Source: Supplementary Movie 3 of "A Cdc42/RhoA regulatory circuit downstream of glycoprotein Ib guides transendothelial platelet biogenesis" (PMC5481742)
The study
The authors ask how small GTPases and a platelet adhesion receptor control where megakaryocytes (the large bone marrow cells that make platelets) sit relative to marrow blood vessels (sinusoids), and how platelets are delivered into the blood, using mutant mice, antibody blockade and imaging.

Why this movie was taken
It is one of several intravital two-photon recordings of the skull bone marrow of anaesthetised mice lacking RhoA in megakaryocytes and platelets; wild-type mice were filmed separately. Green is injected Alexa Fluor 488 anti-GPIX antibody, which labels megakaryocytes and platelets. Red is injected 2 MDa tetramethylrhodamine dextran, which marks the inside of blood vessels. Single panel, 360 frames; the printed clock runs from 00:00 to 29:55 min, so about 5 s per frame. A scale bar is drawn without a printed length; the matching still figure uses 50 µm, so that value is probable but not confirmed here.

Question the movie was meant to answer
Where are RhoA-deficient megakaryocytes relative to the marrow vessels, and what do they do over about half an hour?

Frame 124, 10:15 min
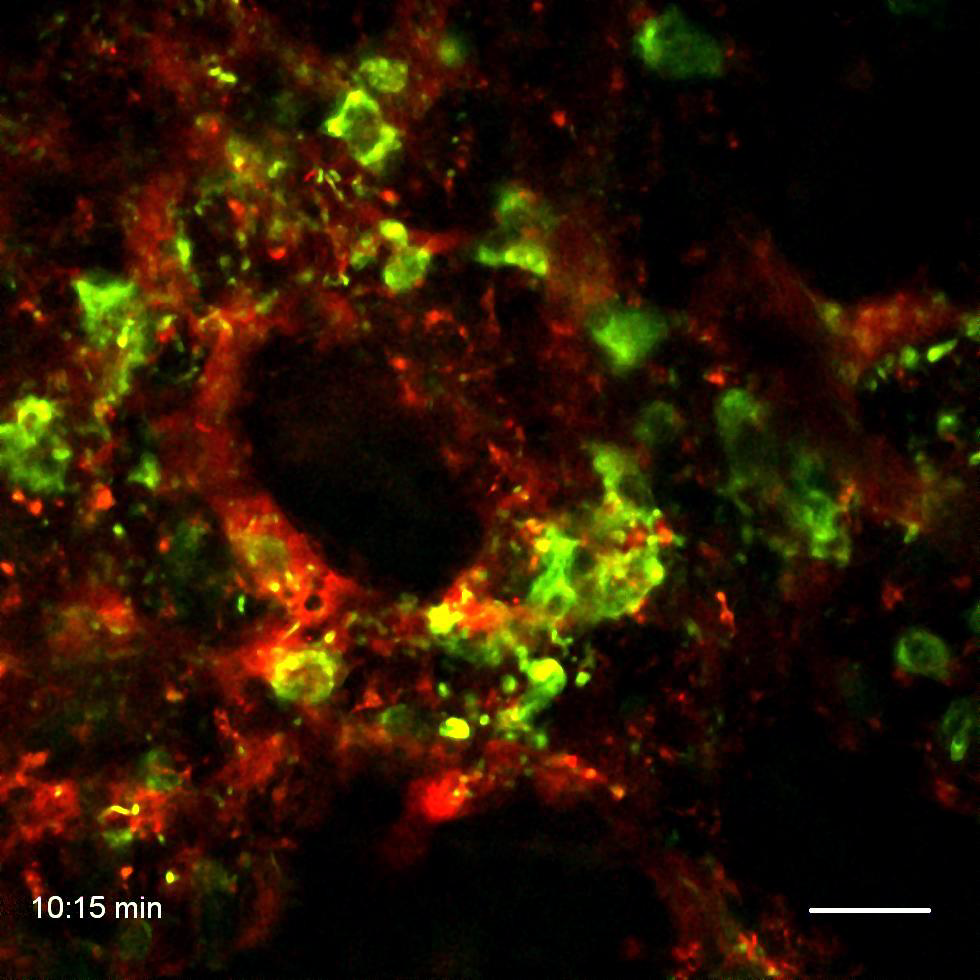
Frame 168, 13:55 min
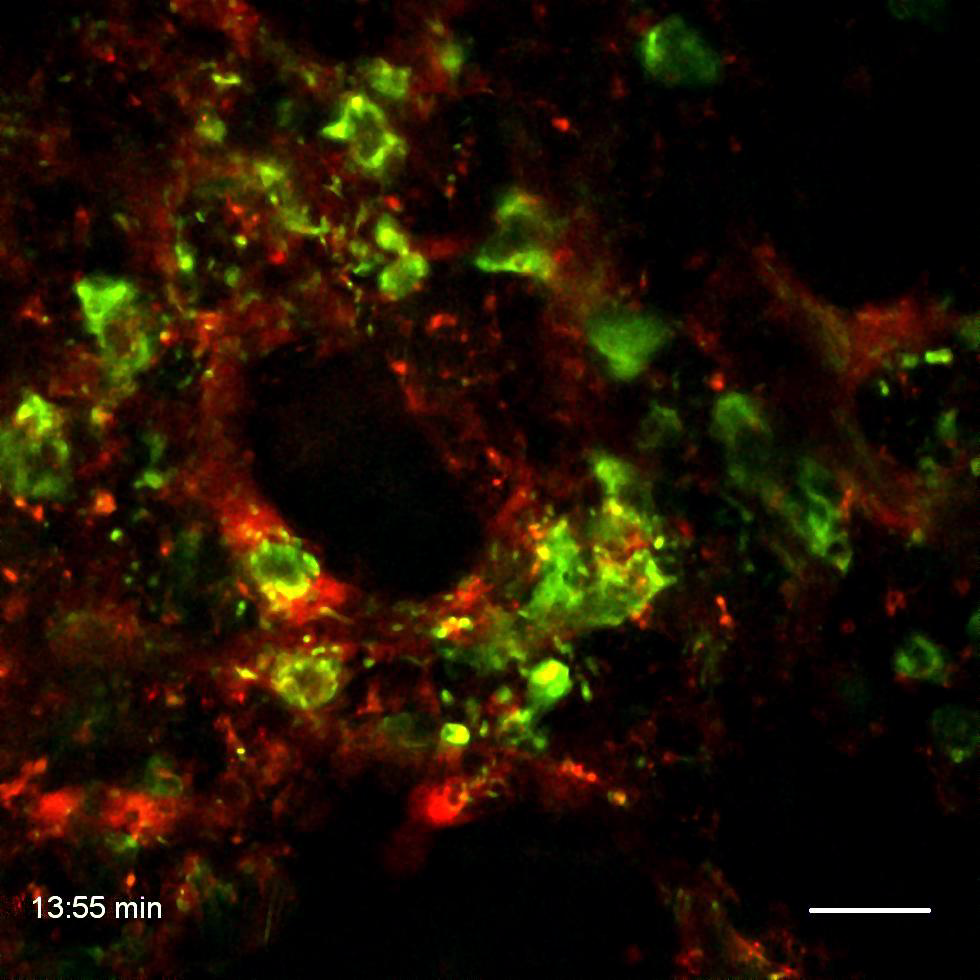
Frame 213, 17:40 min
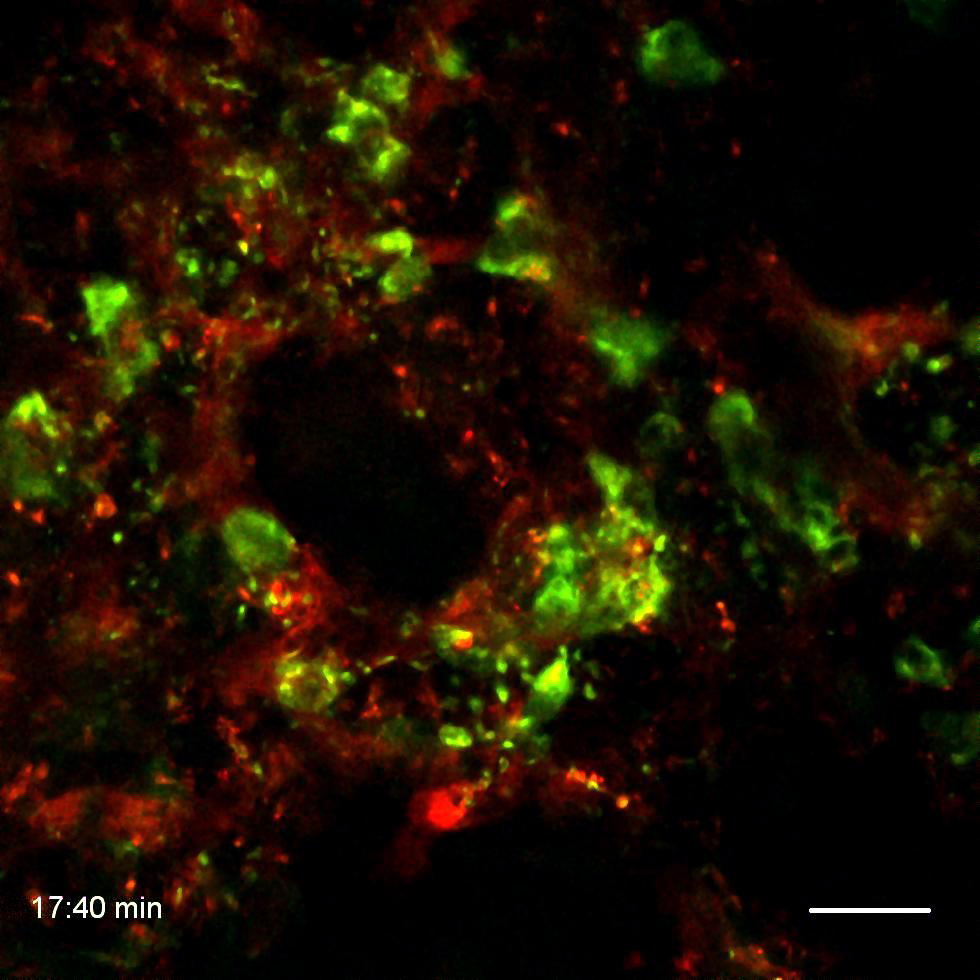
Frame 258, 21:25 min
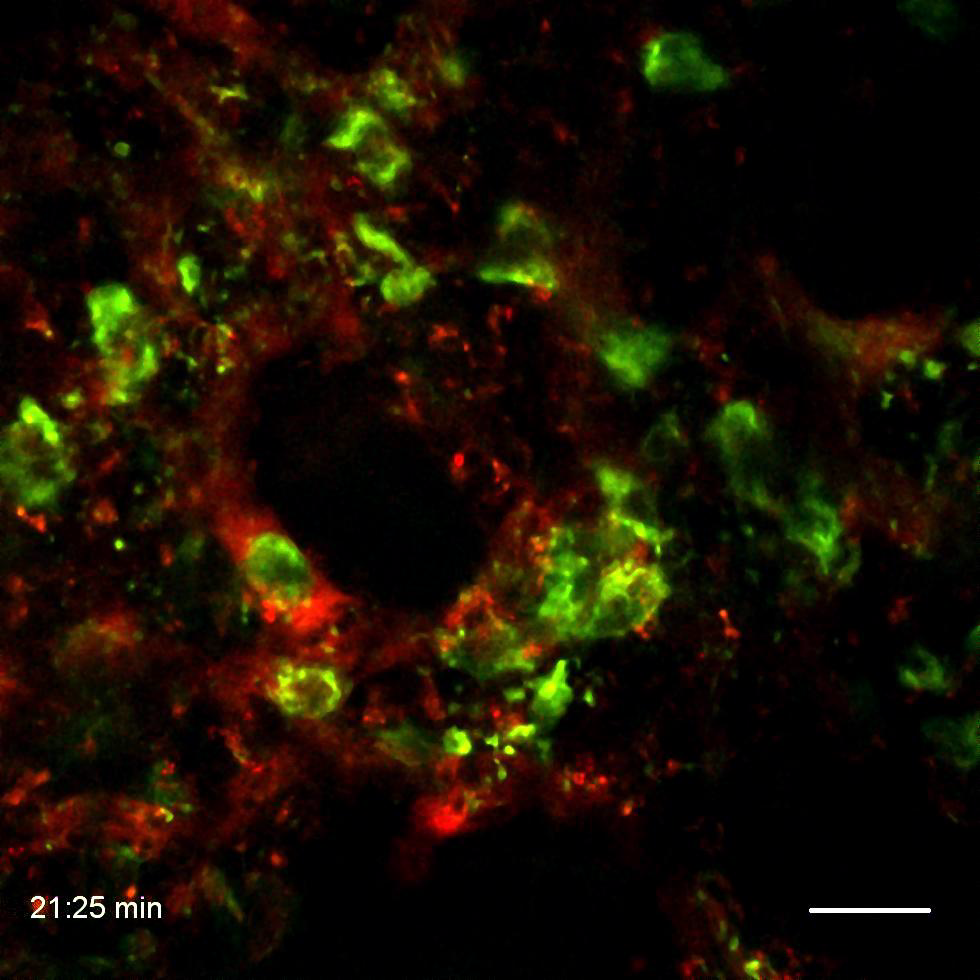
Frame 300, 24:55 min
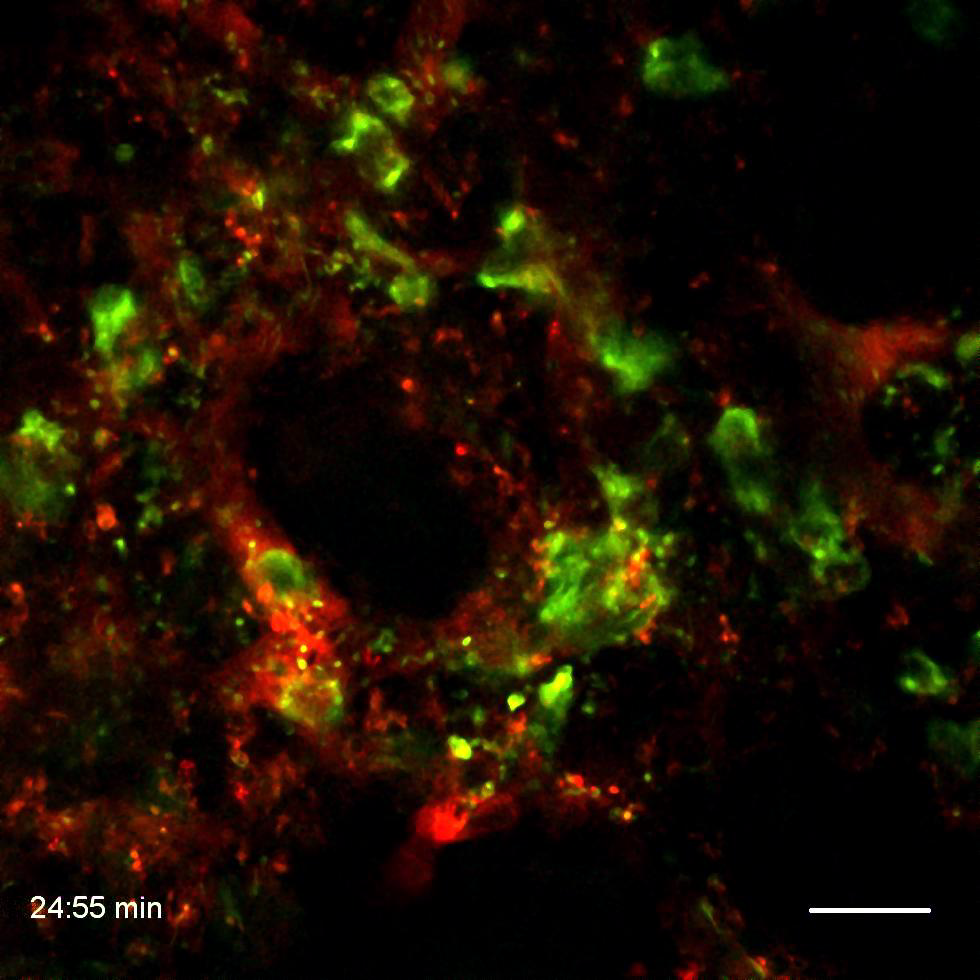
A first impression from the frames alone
A whole megakaryocyte rocks back and forth along a plasma-filled channel, then lodges without being swept away. Seen: a megakaryocyte-sized GPIX-positive cell appears in place, shifts toward its neighbour by about 13:15, moves away until about 19:00, returns within about a minute after 20:25, then stays. The neighbour keeps its position and dextran borders both ends. Known: marrow megakaryocytes are normally almost sessile, and free flow would remove a cell in seconds. Inference: the cell is loosely held in the lumen, by wedging or adhesion, and rocked by reversing pressure. RhoA-deficient cells may enter a vessel yet fail to detach or squeeze onward. Active crawling is an alternative.

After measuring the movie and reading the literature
One megakaryocyte shifts back and forth in marrow vessel
In one mouse bone marrow movie, one large platelet-forming cell lacking RhoA shifted about 20 µm along a blood channel and back while its neighbours stayed nearly still, so a cell the authors describe as stuck inside the vessel can move without washing away; what moves it is untested.

The first reader saw a megakaryocyte shift along a blood-filled marrow channel, come back and stay. For one cell and one event, the pixels bear this out. What drives it could not be tested: the movie has no vessel-wall label, no depth stack and no readable flow direction.

A GPIX-positive body fades into view at frames 117-125 in a dextran-filled pocket crossed by platelets. Against four landmarks it moves 4 µm toward its neighbour by 13:25, 19 µm the other way by 18:35, and returns about 10 µm in the minute after 20:25. It then stays within 3.5 µm to the end. An automatic tracker picked the same cell unprompted and read 21.9 µm; the other 11 spots in the field read at most 6.6 µm. A track started off its centre under-reads it, at 5-7 µm, and two megakaryocytes at the top drift by up to 7 µm, so the size is approximate. The path is continuous and cross-section is steady, which argues against splicing or focus. The return begins just after a discontinuity at frame 246, but the cell is still at the far end then and glides back.

Platelets in the pocket change place every frame, so its remaining suggests attachment or wedging; this is inference. Reversing pressure and active movement both remain open. 'Whole' is inferred too: the body appears in place and, in Movie 4, curves past the channel margin before its green area triples. It may still be entering, be a large protrusion, or have changed depth.

Movie 4 most likely shows the same cell later, still for about 28 minutes, then moving about 45 µm one way. So 'lodges' is temporary, and no independent case was found. In wild-type Movie 1, 13 of 14 spots stayed within 5.8 µm and one unidentified spot read 10.4; in mutant Movie 2, 10 of 12 stayed within 3.4 and two were lost. This is no genotype test.

The paper already reports whole RhoA-null megakaryocytes adhering in the lumen for up to 30 minutes, and Fig. 3f shows what appears to be this cell at two positions; Supplementary Fig. 6 counts such cells without movement. Protrusions that extend and retract in sinusoids are published (PMC6211653), as are wobbling megakaryocytes (PMC5527048). What is left is one measured example of a supposedly adherent cell that moves.

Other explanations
Whole cell or not:
(d) Protrusion of an out-of-plane parent that extends and retracts, about 25%. For: fades in, in place; grows later; known behaviour (PMC6211653). Against: rounded body with a dim nucleus-like centre, size of neighbouring MKs.
(e) Extravascular MK pressed beside the lumen, about 12%. Against: dextran around it; Fig. 3f outlines it inside the vessel. No endothelial label.
(c) Apparent motion from drift, tilt or focus, about 8%. Against: near-still neighbour, steady area, continuous kymograph. For: single plane, and some MKs at the top drift by up to 7 µm.
Drivers, within the main reading, neither tested:
(a) Passive rocking by reversing pressure (first reader). For: return starts within about 20 s of the f246 disturbance. Against: no reversal seen; platelets turn over in both positions; f246 may be only a stage or focus correction.
(b) Crawling or contraction. For: 4-10 µm/min, elongation, trailing beads. Against: RhoA-null cells should contract less (general knowledge). I cannot rank (a) and (b).

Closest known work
PMC5481742 (source; passages, Fig. 3 and Supplementary Fig. 6 opened): nearest. Same cell, reported as a whole MK adherent in the sinusoid. Left as new: that it moves about 20 µm along the lumen and back, 1 cell.
PMC6211653 (passages opened): nearest from others. MKs enter sinusoids as large protrusions; two intraluminal extensions protrude and retract over 20 min without coordination, which the authors take to mean flow alone is not responsible; EM shows an MK mostly in the lumen with a small part still in marrow. Same kind of motion; differs in being extensions of marrow-resident MKs and not RhoA mutants.
PMC5527048 (passages opened): skull MKs sessile, median 0.38 µm/min, 'wobbling' or shifting centre of mass during proplatelet formation. Here 4-10 µm/min in a lumen; frame intervals differ.
PMC12507435 (abstract only): matrix cage anchors MKs; not this motion.

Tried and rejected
Drift or splice: not the explanation. Two cells swapping in depth: kymograph continuous. First automatic run discarded: it started off-centre on the cell, read 5.0 µm, and counted it as a landmark; rerun with positive control in a check. Flow direction or reversal: not readable at 5 s per frame. Flow blockage: upstream dextran falls, but so does whole-field red (49 to 18), and the pocket flicker drop after return (30 to 15) may come from the cell overlapping the ROI; no claim. Movie 4 segmentation sometimes jumps away (about -54 to -61 µm); ignored, so its 45 µm is approximate. A check failed for memory, redone in a check.

